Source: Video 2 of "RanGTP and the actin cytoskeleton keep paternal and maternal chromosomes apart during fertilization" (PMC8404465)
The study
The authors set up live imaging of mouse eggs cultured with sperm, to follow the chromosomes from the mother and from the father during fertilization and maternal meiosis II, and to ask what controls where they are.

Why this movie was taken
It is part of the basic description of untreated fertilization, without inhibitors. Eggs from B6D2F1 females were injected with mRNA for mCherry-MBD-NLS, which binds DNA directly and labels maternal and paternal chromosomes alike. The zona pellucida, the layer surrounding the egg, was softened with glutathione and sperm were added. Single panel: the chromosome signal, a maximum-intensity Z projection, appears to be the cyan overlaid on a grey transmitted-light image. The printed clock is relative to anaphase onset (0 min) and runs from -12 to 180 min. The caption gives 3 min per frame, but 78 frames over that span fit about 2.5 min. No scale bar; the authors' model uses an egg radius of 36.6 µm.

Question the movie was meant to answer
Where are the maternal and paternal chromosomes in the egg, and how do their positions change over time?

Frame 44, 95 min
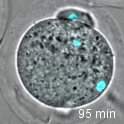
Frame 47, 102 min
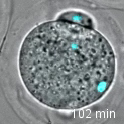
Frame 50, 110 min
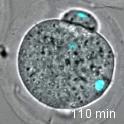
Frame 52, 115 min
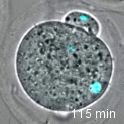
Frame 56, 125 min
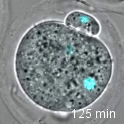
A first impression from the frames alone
Two distant genomes in the egg loosen together while the extruded sister set lags behind a closing partition. Seen: the retained maternal set spreads and dims from 105-110 min. The paternal DNA, about 35 µm away, starts to broaden at about 110-115 min. The polar body chromatids, sisters of the retained set, stay a compact bright strip until about 117 min and form a rounded mesh only by 125-130 min. The partition looks nearly continuous from about 102 min. Established: loosening at meiotic exit follows falling Cdk1 activity and rising phosphatase activity. Inference: the egg cytoplasm crosses this threshold as a whole, and the polar body becomes a separate compartment with its own later clock. Shared sisters make it a natural internal control. The strip turning in projection could shift the apparent polar body onset.

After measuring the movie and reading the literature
Polar body chromatin loosens later than egg sister
In three fertilized mouse eggs where both could be measured apart, the mother's chromosome set thrown out into the second polar body began to spread 5 to 19 minutes later than its sister set kept in the egg; in one of the three the delay is too short to separate from ordinary scatter.

By area, the polar body set spreads later than its sister in 3 of 3 clean pairs, but only one clearly exceeds the scatter between masses sharing a cytoplasm. No kinase reporter, bleaching test or unsaturated volume exists, so cause and closure are untested.

When meiosis II ends, one maternal set stays and makes the female pronucleus; its sister leaves in the second polar body. In the main egg the retained set dims from about 103 min and spreads from 109, the paternal mass spreads from about 115, and the polar body set keeps its peak until about 119 and spreads from 120.5. The polar body's summed signal is steady while its peak falls, which points to spreading, and a mesh is visible by frames 57-58. The lag is 11.5 min by area, 16 by peak and 6.5 by minor axis. Maternal before paternal is not firm: the minor axis puts them within 2.5 min in the opposite order.

Elsewhere the polar body is later by 5 min in V8 DMSO and 19 in V6 move-away. V6 fusion (+15) and center (+4.5, or about 18 with an earlier baseline) go the same way, but the egg mass there includes sperm DNA. V1 agrees by eye. The V6 egg that expelled sperm DNA shows no polar body swelling for 34 min, but that mass is mixed and is not counted.

Other measurements weaken a clean two-clock story. In V8 DMSO the paternal DNA starts 12 min after the maternal and after the polar body; its minor axis even puts the polar body first. In the LatB egg, with no polar body, two masses in one cytoplasm differ by 8 min, though one is fused with sperm DNA. V6 and V8 are saturated. In V6 move-away, by contrast, the two egg masses start within 3 min of each other and the polar body well after.

A small compartment could run its exit programme later, or could lack envelope and import material; slower growth in V6 suits the second. Cdk1 is a poor choice of trigger: cyclin B loss goes with anaphase and polar body emission, and MAPK falls around pronuclear formation (PMC4058113).

In what was read, the source paper plots positions and fusion and not loosening; several figures on other topics and Fig. S2 were not opened. PMC7864974 filmed the same structures but analysed migration. What is left as new is a small timed sister comparison, of an expected kind.

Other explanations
1. Limited supply: the polar body has little membrane, lamin, importin and free reporter, so it swells visibly later with the same trigger time. For: slower growth in V6 move-away. Against: the main polar body keeps its peak flat about 15 min and then falls abruptly, more like a late start. About 0.3, overlapping with the small-compartment cause.
2. Ordinary scatter between chromatin masses: 8-12 min occurs within one cytoplasm. For: covers V8 DMSO, V6 center and nearly the main egg by area. Against: same sign by area in all five eggs; 19 min in V6. About 0.25.
3. Projection: an edge-on plate turning face-on. For: polar body masses shorten and round before swelling in V8 and V6. Against: peak fall at conserved total and mesh in the main movie. About 0.1 as the whole effect.
4. Threshold and clipping: in V6 and V8 about 50-75% of mask pixels are at 245 or above, so dimming is hidden and a brighter mass is timed differently; V8 shows the maternal set meshy at frames 43-44 while the others are white. Cannot explain the main polar body. About 0.1.
5. A polar body in poor condition (V1 looks wrinkled) may explain long delays. Flattening against the cortex was not tested.

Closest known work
Nearest opened: PMC7864974 (by keyword), 3D H2B-mCherry movies of mouse zygotes with both pronuclei and the second polar body labelled, aligned to pronuclear formation. Same material; the passages seen analyse migration and do not time the polar body set. Left as new: a timed comparison of the two sister sets, in three clean pairs.
PMC4058113 (by keyword): cyclin B/MPF falls early, MAPK around pronuclear formation, driven by phosphatase activity. General rule only; nothing on the polar body's own kinase activity in the passages seen.
PMC2746308 (by keyword): sperm-induced cones do not abscise and regress by pronuclear formation; no sister timing.
PMC8404465 (source, by keyword): same movies, no decondensation timing found.
PMC7162913 (search result only, not opened): whole maternal set extruded into the second polar body.
Nine searches found no paper timing the sister sets. That second polar bodies can form a nucleus is known from memory, not tested here. Older closed literature was not reachable.

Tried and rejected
Minor axis in V8 and V6 was set aside as the main measure because plates round before they swell; it went against the reading in V8 DMSO (polar body 37.2, maternal 39.3). First V6 area baselines were taken before the masses shrank: center gave wide fits (polar body 68.0 [61.4-71.8], egg mass 60-61) and fusion 71.0 versus 64.0. Refits near the local minimum, with windows chosen by eye, gave 65.0 versus 63.2 and 70.0 versus 64.0, so V6 center changes from about 18 to 4.5 min with the window. V9 DMSO: maternal mass grows gradually, the polar body mass plateaus to frame 57, then merges with another; no clean onset. V9 LatB masses merge. V4 ends before loosening. V1 is clipped, tail-labelled and defocuses; by eye only. Final size ratios rejected because compartment size limits growth.

